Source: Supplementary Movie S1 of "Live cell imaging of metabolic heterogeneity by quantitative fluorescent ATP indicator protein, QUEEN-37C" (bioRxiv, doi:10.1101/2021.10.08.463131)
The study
The authors build a single-fluorescent-protein sensor for measuring ATP concentration in living mammalian cells at 37°C, and use it to image individual cells in culture.

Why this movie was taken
It tests how MDCK (canine kidney epithelial) cells stably expressing QUEEN-37C respond to blocking ATP synthesis. Oligomycin A (oliA) inhibits oxidative phosphorylation; oxamate (oxa) inhibits lactate dehydrogenase, a glycolytic enzyme. Cells get mock medium, then one drug, then both; on-screen labels give the treatment. Colour is the 405/488 nm excitation ratio: red is high ATP (ratio 1.3, 6.2 mM), through green and cyan, to blue (ratio 0.4, 0 mM). Nuclei look dark because sensor signal is weak there. Several single-panel timelapses are joined end to end: low density (about 2000 cells/mm²) and high density (about 4000 cells/mm²), each with an oliA or oxamate test. The first title card reads low density, 210 cells per field, oliA test. Confocal, frames about 70 s apart; clock top right in minutes. Field about 318 µm wide; no scale bar seen in the supplied frames.

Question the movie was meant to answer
Does the ATP signal in MDCK cells change with each inhibitor, and does this depend on cell density or differ between cells?

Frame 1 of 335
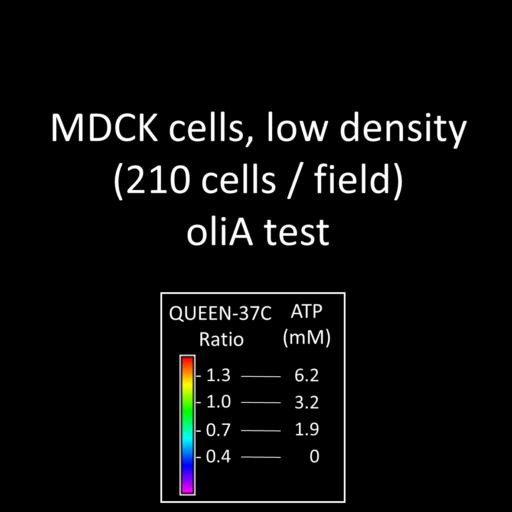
MDCK cells are kidney epithelial cells that grow as a sheet and spend ATP continuously, much of it on ion pumping, the cytoskeleton and biosynthesis. Two routes refill the pool: mitochondrial ATP synthase, driven by the proton gradient, and glycolysis in the cytosol, which keeps running when lactate dehydrogenase regenerates NAD+. Because production normally tracks consumption, a steady ATP level says little about which route supplies it.

The experiment exposes that by removing the routes in turn. Oligomycin A blocks the proton path through ATP synthase. If glycolysis can compensate, ATP should hold until oxamate is added; if not, it should fall with oligomycin alone. QUEEN-37C reports the balance of synthesis and use in each cell, in sensors of this family through an ATP-binding bacterial ε subunit that alters a GFP's excitation. The printed calibration is nonlinear: a ratio step from 1.0 to 1.3 spans 3.2 to 6.2 mM, so changes among ATP-rich cells will look compressed.

No cells are visible yet, so their resting ATP is unknown. The title card announces the sparse culture, 210 cells per field, or about 480 µm² per cell, where cells probably have room to spread and may still be proliferating.

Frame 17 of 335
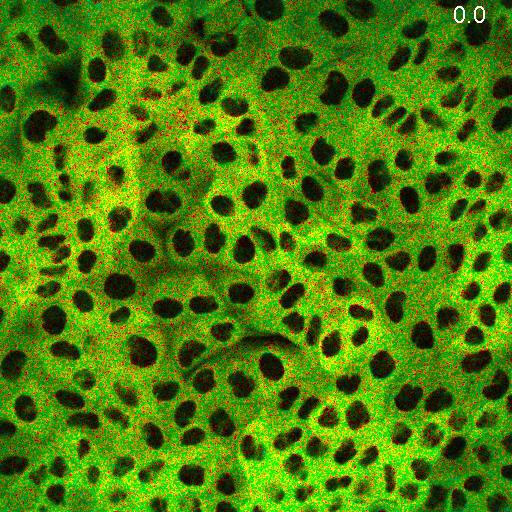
The resting MDCK cells hold millimolar ATP at the clock's zero, before any treatment label appears. Cytoplasmic QUEEN-37C ratios lie mostly around 1.0 to 1.2, or roughly 3 to 5 mM by the printed calibration, so synthesis is keeping the pool well filled. This frame cannot say whether mitochondria or glycolysis does most of that work.

Neighbouring cells sit at similar levels, with some patches modestly higher. Those could be real metabolic differences, but pixel noise makes a single frame weak evidence for them. The dark nuclei do not show ATP depletion: little sensor is there, probably because it is made in the cytosol and is too large to enter nuclear pores readily, whereas ATP itself passes freely.

My earlier remark about room to spread needs correcting: even at "low" density the cells already form a nearly continuous sheet, broken mainly by a narrow curved dark cleft, perhaps a gap or fold. Later density comparisons will therefore be between looser and tighter packing, not isolated cells and an epithelium.

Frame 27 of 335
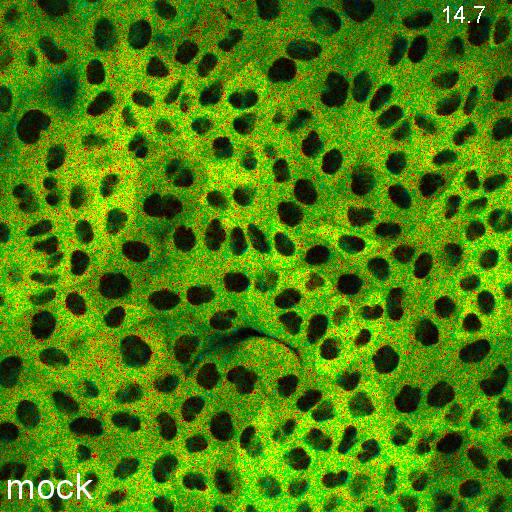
The sheet keeps its ATP pool filled through the untreated baseline and the mock medium change. At 14.7 min, the first view labelled mock, most cytoplasm still reads about 1.0 to 1.15, marginally higher than just before, after a slow slide during the baseline from a median near 1.09 to 1.05. Handling and vehicle therefore cause no lasting ATP loss, though the clock's jump from 10.5 to 14.7 min could hide a brief dip. This is the reference for oligomycin; it still does not reveal which route makes the ATP.

The tissue is less still than its ATP. The curved cleft and dim areas around it widened over the first 10 min, then shrank across the medium change as many nuclear profiles changed together. The sheet probably shifted in height relative to the optical section, though cell movement or a fluid-filled fold could contribute. Cells that dimmed there did not clearly change ratio, so they lost in-plane sensor signal rather than ATP. The low ratios now tinting the darkest gaps are likewise unreliable, because little sensor signal lies there.

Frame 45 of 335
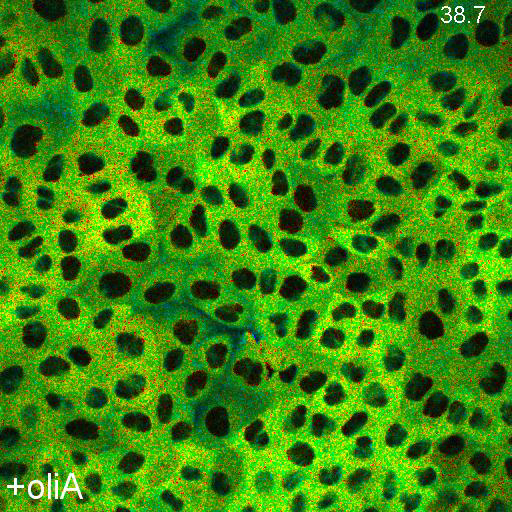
The sheet shows no general ATP collapse in its first minutes with oligomycin. Most cytoplasm at 38.7 min still reads about 1.0 to 1.2, close to late mock, after a slight easing from the high first mock reading. If the drug has already reached ATP synthase, glycolysis is probably covering demand, perhaps by speeding up, or use has fallen. But the clock places its addition only minutes back, too early to call this compensation.

Low ratios have appeared in the dimmest places, including the cleft and a weakly labelled cell below it. The gaps took on a similar tint after the mock change and lost it by about 18 to 25 min, so this is probably background or focus mixing into weak signal. Real ATP loss in that cell remains possible.

During mock, the cleft's long arm shortened while its other end spread as dark channels around neighbouring cells, whose cytoplasm kept its ratio. That local reshaping preceded oligomycin, so the drug did not start it.

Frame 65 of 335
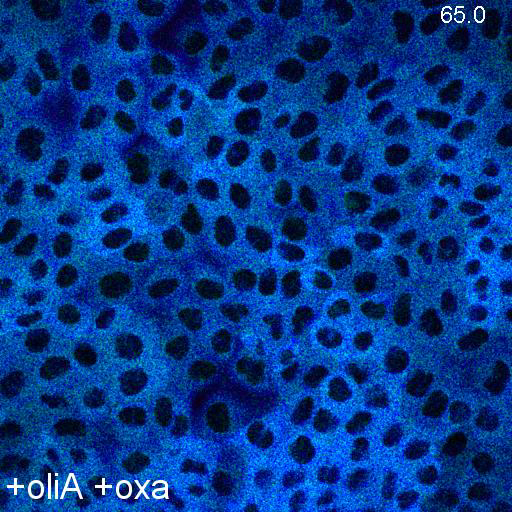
The sheet's ATP pool holds under oligomycin, then collapses once oxamate is added. Up to the last oligomycin view at 60.8 min most cytoplasm still reads about 0.95 to 1.05, only slightly lower than late mock. By 65.0 min, with both drugs, every cell in view has fallen to about 0.4 to 0.45, near the bottom of the scale, probably well under 1 mM. Several millimolar ATP is gone within 4.2 min, so the cells are still consuming fast.

If oligomycin was working, glycolysis had been carrying the sheet. Oxamate probably starves glycolysis of NAD+ by blocking lactate dehydrogenase, leaving neither route to refill the pool. Oxamate alone might do the same, which its own test must settle; an acid shift affecting the sensor could also exaggerate the drop.

Cells keep their sensor and their places, so this is not lysis. The weakly labelled cell's low ratio had reversed by 42.2 min under oligomycin, so the ATP loss I left open there was not sustained.

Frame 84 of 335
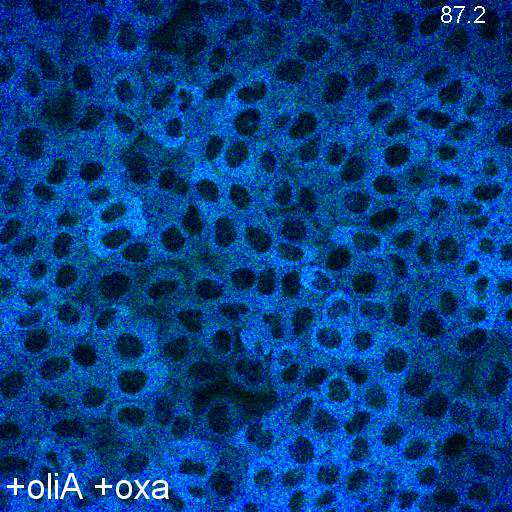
With both ATP routes inhibited, the sheet stays energetically exhausted: no cell regains its resting ATP in 22 min. Most cytoplasm sits at about 0.41 to 0.44 throughout. The mock change caused no such lasting loss, so an effect of handling is unlikely. Any remaining ATP use has probably slowed to match a trickle of synthesis, as pumps and kinases run short of substrate. Near the scale's floor, though, the sensor cannot rank the cells well. Ratio creeps up by only about 0.03, in well-labelled cytoplasm as well as dim areas and without any cell standing out, so it is too small and too uniform to call recovery; bleaching or a slow pH shift could produce it.

The cells keep their places and sensor, so there is no widespread lysis. Some better-labelled cells now stand out more from their neighbours, with bright cytoplasm ringing the nucleus and, in places, sharper borders. That may be rounding or bulging: in other work, ATP depletion disrupts actin and tight junctions in MDCK cells. But these cells were already brighter before the drugs and nuclear contrast fell across the sheet, so a focus shift could contribute, and junctions are not labelled here.

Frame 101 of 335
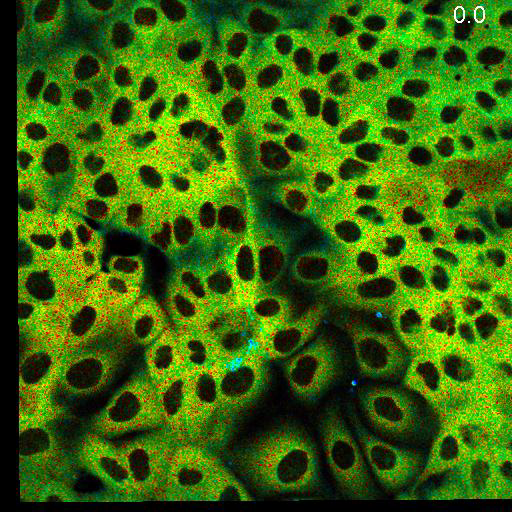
A fresh, untreated MDCK culture with a full ATP pool now replaces the exhausted one, so the jump in ratio is not recovery. At its clock's zero, most cytoplasm reads about 1.0 to 1.2, like the first culture at rest. Oxamate will come first here, testing whether it can collapse ATP alone. Pyruvate could still feed mitochondria, and redox shuttles could reoxidise glycolytic NADH, so working mitochondria may keep ATP up.

This sheet is looser, at about 590 µm² per cell, with real gaps and broad, isolated-looking cells beside tightly packed ones. That corrects my earlier view that low density meant only looser packing. The spread cells' cytoplasm around the nucleus has ratios similar to the packed cells', so spreading has not obviously changed resting ATP; their dim, thin margins are less reliable. The small low-ratio specks are probably autofluorescent debris or vesicles rather than ATP-poor cells.

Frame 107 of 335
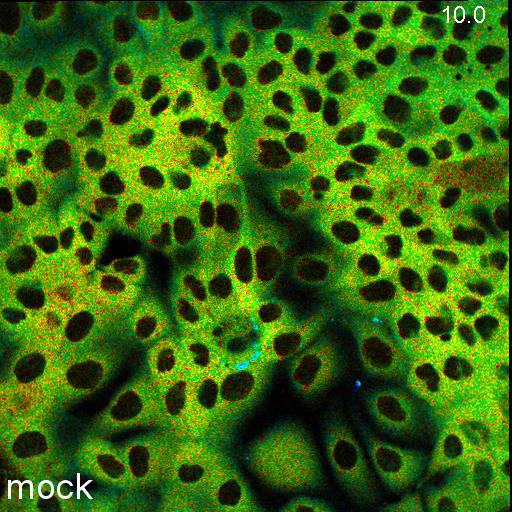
The second culture also keeps its ATP pool filled through its untreated baseline and the mock medium change. Most cytoplasm still reads about 1.0 to 1.2 at 10.0 min, the first view labelled mock, with no sustained change before it. Packed and spread cells alike show no lasting loss, so this is a sound reference for oxamate, although the clock's jump from 5.8 to 10.0 min could hide a brief dip.

One broad, isolated-looking cell is probably entering mitosis. Its nucleus slowly fills with sensor over the last minutes of baseline, then vanishes between 5.8 and 10.0 min, leaving sensor evenly through the centre of a more compact cell, as nuclear envelope breakdown and rounding would. A higher optical section through the cytoplasm above its nucleus is less likely: neighbouring spread cells keep their nuclei dark in the same views, although their thin margins dimmed. Its ratio stays close to its neighbours', so the change does not signal ATP loss.

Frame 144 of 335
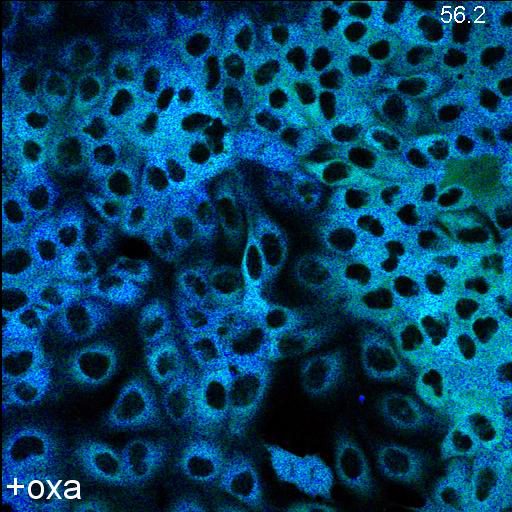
Oxamate alone drops the sheet's ATP almost to the sensor's floor. Cytoplasm still reads about 1.0 to 1.1 at the last mock view, 29.8 min, but by 34.0 min most has fallen to roughly 0.45 to 0.57; it bottoms near 36 min and rises only slightly by 56.2 min. These cells therefore seem to depend on LDH-supported glycolysis, and mitochondria do not restore the pool, contrary to the possibility I raised. The first culture's collapse thus need not have required loss of both routes. Oxamate may also impair pyruvate use or redox shuttles; it enters mitochondria in other cells (PMC6290536), and a pH effect on the sensor remains possible.

The loss is uneven: a packed region holds about 0.50 to 0.57 against 0.43 to 0.49 elsewhere, though it was not higher under mock. Residual mitochondrial synthesis or lower demand could explain this.

The nucleus-free cell was indeed in mitosis. From about 23 min, still under mock, a thin sensor-free plate crosses it, probably aligned chromosomes. As ATP collapses the plate splits in two by 34 to 35 min, and the halves reach about 12 µm apart by 40 min. There they stop: only a shallow waist forms, and the cell has not divided by 56.2 min, probably because motors and the furrow lack ATP.

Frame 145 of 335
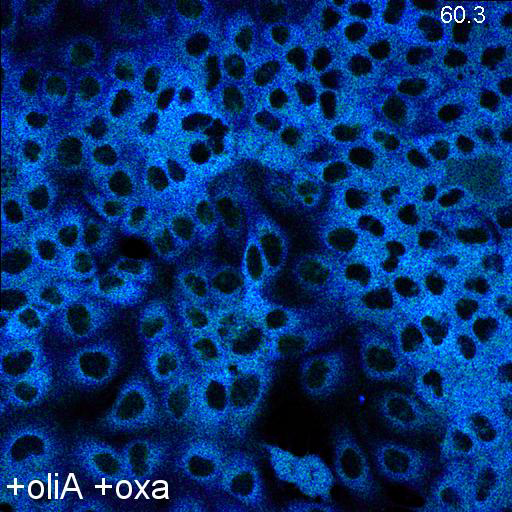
Oligomycin removes the little ATP that oxamate had left, so mitochondrial ATP synthase was still making some of it. Between 56.2 and 60.3 min most cytoplasm drops from about 0.46 to 0.53 to roughly 0.40 to 0.44, the sensor's floor. The direction is informative: had the synthase been running in reverse and burning ATP, blocking it should have spared the pool. The mock change caused no comparable loss, so handling is an unlikely cause.

The packed region that had partly resisted oxamate falls about twice as far, from 0.53 to 0.43, and now matches the looser cells. This favours residual mitochondrial synthesis as the source of its advantage, although lower demand could have helped, and the floor hides small remaining differences. One weakly labelled, sharply bordered cell at its edge falls furthest, from about 0.65 to 0.46; it had been climbing under oxamate, so it probably had an active mitochondrial supply, though its dim signal makes the values uncertain. Mitochondria could not replace glycolysis under oxamate, but they did support a small reduced pool.

Cells keep their positions and sensor, so this is not lysis. The faint higher ratios in nuclei are probably background, not preserved ATP.

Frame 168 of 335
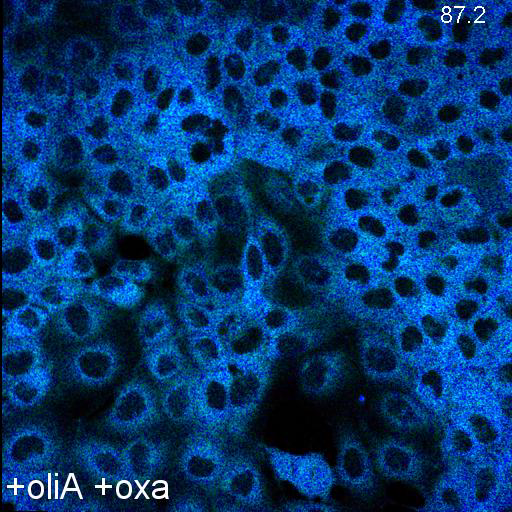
With both routes blocked, the second culture stays energetically exhausted. For 27 min after oligomycin joined oxamate, most cytoplasm remains at the sensor's floor, creeping from about 0.42 to 0.44, and no cell regains its resting ratio. Any other ATP source, such as substrate-level phosphorylation in mitochondria, is evidently too small to refill the pool. The packed region does not regain its earlier advantage, consistent with that advantage having come from mitochondrial synthesis. Both cultures therefore end alike whichever drug came first, but in each the large fall came with oxamate.

The mitotic cell stays stalled after anaphase. Its two separated chromosome plates hold about 12 to 13 µm apart, no nuclei re-form around them, and the shallow waist between them deepens little, so it remains one cell at 87.2 min, more than 50 min after its chromosomes parted. An ATP-starved spindle and contractile ring would be expected to halt like this, but one cell cannot exclude oxamate acting some other way.

Most cells keep their positions and sensor, so half an hour of depletion has not caused widespread lysis. The faint tint in nuclei and dim margins shifts as signal changes, which supports background rather than local ATP.

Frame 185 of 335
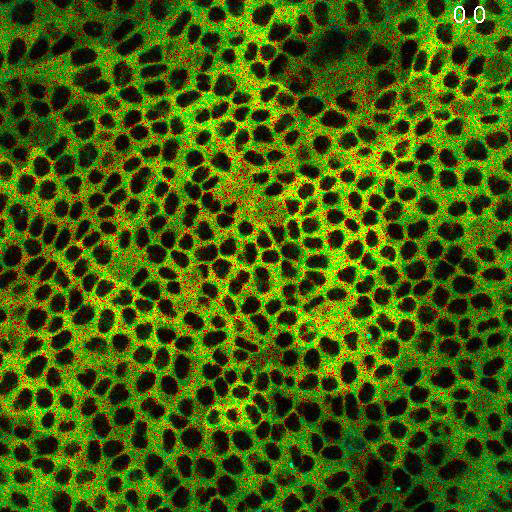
A new, untreated and densely packed MDCK sheet now begins the oligomycin test, so its full ATP pool is not recovery from exhaustion. At 430 cells per field, each cell occupies about 235 µm², roughly half the area in the first culture. The sheet closes almost without gaps, and small nuclear profiles sit separated by narrow strips of cytoplasm. Such cells are probably taller, and crowding may have slowed their proliferation, but neither can be measured here.

Crowding has not visibly lowered resting ATP: most cytoplasm reads about 1.0 to 1.2, close to both sparse cultures. That does not mean the supply is the same, because different mixes of glycolysis and mitochondrial synthesis can hold the same level. If crowding shifts cells toward mitochondria, oligomycin alone should lower ATP here, as it did not in the sparse sheet.

Ratios run slightly higher in some central areas than toward the margins, but one noisy frame, with uneven signal, cannot establish metabolic differences between cells.

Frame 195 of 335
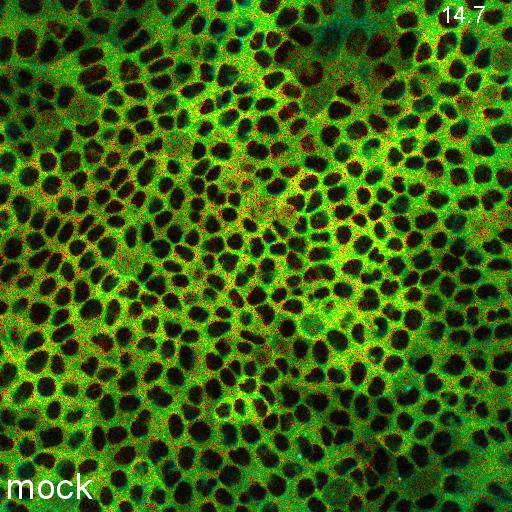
The crowded sheet keeps its ATP pool filled through the untreated baseline and the mock medium change. Most cytoplasm still reads about 1.0 to 1.2 at 14.7 min, perhaps slightly lower than before, so any effect of handling is small beside the oxamate collapse. This is the reference for oligomycin, though the clock's jump from 10.5 to 14.7 min could hide a brief dip.

The modestly higher ratios in central cells recur throughout the baseline and largely survive the medium change, so they are not single-frame noise, as I had allowed. They may reflect local differences in ATP supply or demand, but signal is also stronger there, so uneven optics remain possible.

One cell in that central region shows sensor filling its previously mottled nuclear area at 14.7 min. A shifted optical section across the medium change is the likelier reason, because the whole sheet moved then and the area was already only grazing a nucleus; entry into mitosis would need the filled, rounded form to persist. The low-ratio tint that appears in some nuclei and the dim patch is probably background, as after the first culture's mock change.

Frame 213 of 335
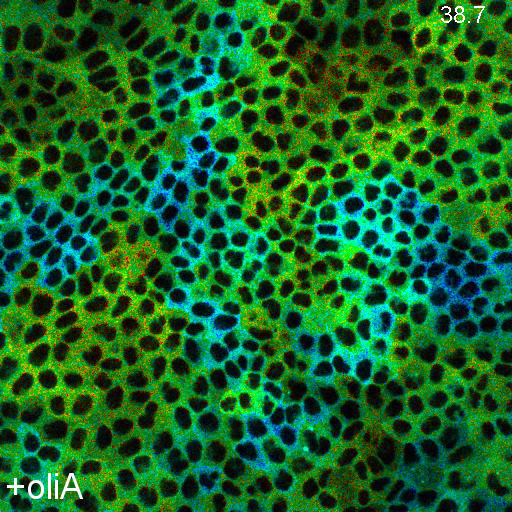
Oligomycin breaks this previously near-uniform sheet into a patchwork of metabolic states. ATP holds through mock to 34.5 min, but by 38.7 min, at the first view labelled oliA, irregular groups of neighbouring cells have fallen to ratios of about 0.55 to 0.75 while others stay near 1.0, with many cells in between. The fallen cells were evidently relying on mitochondrial ATP synthase more than their glycolysis could replace; the rest have enough glycolysis, or lower demand. The sparse sheet showed no such loss at the same clock time, so crowding probably shifts some cells toward mitochondria.

Resting ATP did not reveal this difference: late-mock ratio does not predict which cells fall. Local packing does so only weakly, more tightly packed cells tending to fall further. The patches often end abruptly between neighbours and enclose a few ATP-rich cells, which argues against slow drug diffusion or free ATP sharing across those borders. Their coherence might reflect shared lineage or coupling as well as crowding, and neither is tested here. Signal and cell positions persist, so this is not lysis; a banded view at 17.0 min is a scanning fault, not an ATP dip.

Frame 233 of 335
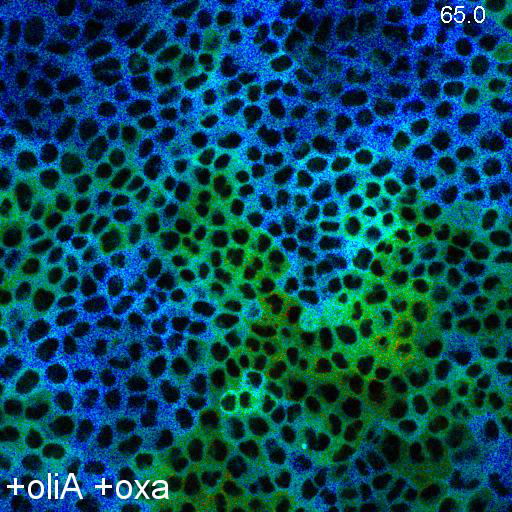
Adding oxamate nearly reverses the sheet's metabolic pattern. By 65.0 min, the cells that had stayed ATP-rich under oligomycin, near 1.0 at 60.8 min, have mostly fallen to about 0.4 to 0.55, so LDH-supported glycolysis had been sustaining them. Yet many cells in the oligomycin-sensitive patches, with some neighbours, still read about 0.6 to 0.8. Most of these have merely kept what they had, and only a few read slightly higher than before oxamate. The sparse sheet instead fell uniformly at this point.

The sensitive cells had already begun to recover a little: their ATP was lowest around 40 to 42 min, then rose by about 0.1 in ratio by 60.8 min, though some stayed low. Those cells probably raised glycolysis or cut demand.

The reversal suggests that the most glycolytic cells fail first when LDH is blocked, perhaps because a fast flux runs out of NAD+ soonest, while cells with slower glycolysis or lower demand last longer. Slower oxamate entry into those patches, fresh glucose, or oligomycin diluted by the medium change could also contribute, and a pH effect would need to differ between patches. This is only the first view with both drugs, so their ATP may yet fall.

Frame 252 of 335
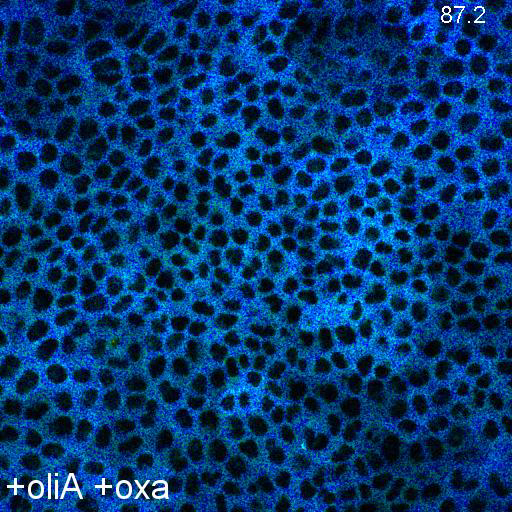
The crowded sheet now loses its remaining ATP, and its metabolic patchwork disappears. By 66.2 min most of the cells that had held out have dropped to about 0.4 to 0.5, and the last few groups follow by 68.5 min, so their advantage was a delay of minutes rather than lasting resistance. Falling this far within 1 to 3 min means they were still consuming ATP quickly. That makes low demand a poor sole explanation for their earlier hold; probably their glycolysis took longer to fail as oxamate acted, whether or not it had been raised during oligomycin. A brief boost from fresh medium remains possible, but a sustained mitochondrial supply does not fit.

No cell regains its resting ratio by 87.2 min. The sheet-wide upward drift, from about 0.41 to 0.44, is as small and slow as in the two sparse cultures, so a shared imaging or pH drift is more likely than recovery. Cells keep their places and sensor, so there is no widespread lysis. Sparse and crowded sheets thus end alike: density altered the response to oligomycin, not the outcome of losing both routes.

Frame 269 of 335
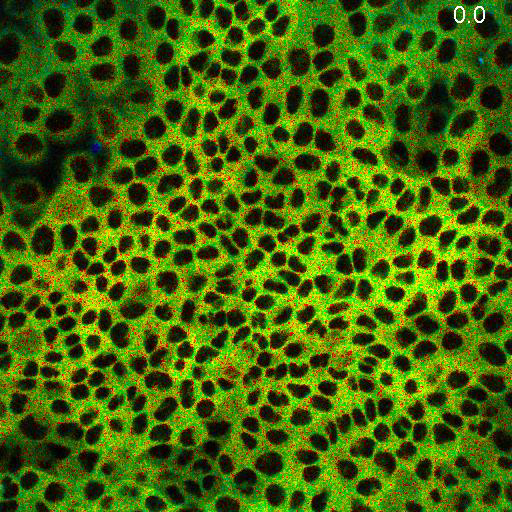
A fresh, untreated crowded culture with a full ATP pool replaces the exhausted sheet, so the higher ratio is not recovery. This is the high-density oxamate test, with 382 cells per field, or about 265 µm² each. Most cytoplasm reads about 1.0 to 1.2, as in the other three cultures at rest, so resting ATP again gives no clue to which route supplies it.

Oxamate can now test the idea that crowding shifts some cells toward mitochondria. If so, patches of cells should keep more ATP than the sparse sheet did under oxamate, then lose it to oligomycin. A near-uniform collapse would suggest that even oligomycin-sensitive cells still need LDH-supported glycolysis.

Packing varies within this sheet: cells beside a dark gap near one edge have larger, more widely spaced nuclei than the tightly packed majority, allowing a local comparison. Their slightly lower ratios accompany weaker signal, so a metabolic difference is not established.

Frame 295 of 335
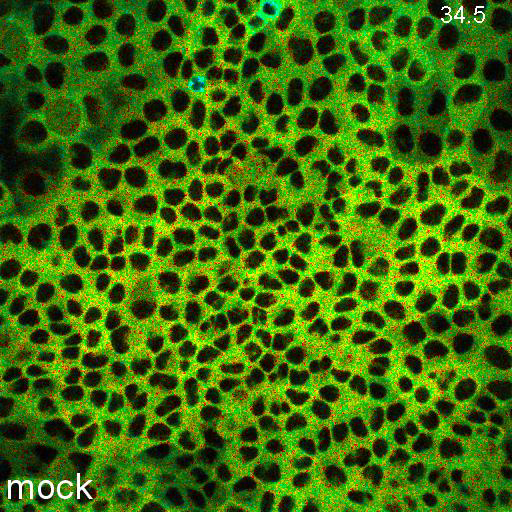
The crowded sheet keeps its ATP pool filled through baseline and mock, while a few individual cells fail on their own. Most cytoplasm still reads about 1.0 to 1.2 at 34.5 min, after at most a slight dip near 12 to 15 min, so this is a sound reference for oxamate.

One small cell in a packed area begins to lose ratio by about 4 to 6 min, before the medium change, and reads roughly 0.5 to 0.6 by 14.7 min. It then shrinks and its dark nuclear area becomes irregular. Another cell near the sheet's edge of view, with an adjoining neighbour, turns low by 29.8 min. Their sensor signal is strong, so this is not background. They are probably dying or about to be extruded: in other MDCK sheets, crowded cells lose ATP before they depolarise, shrink and leave (PMC12571905), though acidification could also lower the ratio. Adjacent cells keep their ATP, again arguing against free sharing.

Beside the gap, a spread cell probably enters mitosis. Its dark nucleus fills with sensor between about 18 and 20.5 min, as nuclear envelope breakdown would allow, and the cell then stays round at near-normal ratio through the end of mock.

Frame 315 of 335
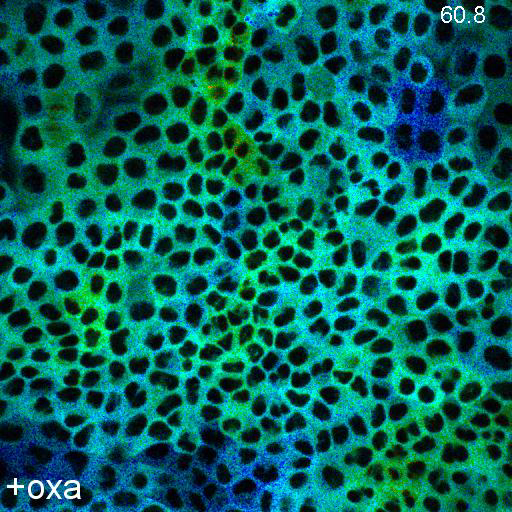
Oxamate lowers ATP across the crowded sheet gradually and unevenly. At 38.7 min, the first oxamate view, many tightly packed cells still read about 1.0 while others are already at 0.6 to 0.8; the median sinks to about 0.67 by 41.0 min and 0.59 by 43.3 min, then recovers slightly to 0.64 and holds to 60.8 min. The sparse sheet was already near its floor at its first oxamate view. LDH-supported glycolysis therefore matters to nearly every cell, yet most keep more ATP than the sparse sheet did, probably through mitochondria; oligomycin must test that. Lows rise and highs ease, so supply or demand readjusts.

One sharply bordered patch with four nuclei drops at once to the floor, about 0.39, and stays there, although it read 1.0 under mock. It could be four related cells or one multinucleate cell.

Beside the gap, the mitotic cell shows a chromosome plate at 38.7 to 42.2 min, elongates, furrows by about 47 min and is two by 50.3 min, at a ratio near 0.7. A second cell loses its nuclear boundary under oxamate by about 50 min and rounds up, with a plate beginning to form by 60.8 min. Reduced ATP evidently still supports mitotic entry and division. The small failing cell leaves the optical plane, and the other pair fragments.

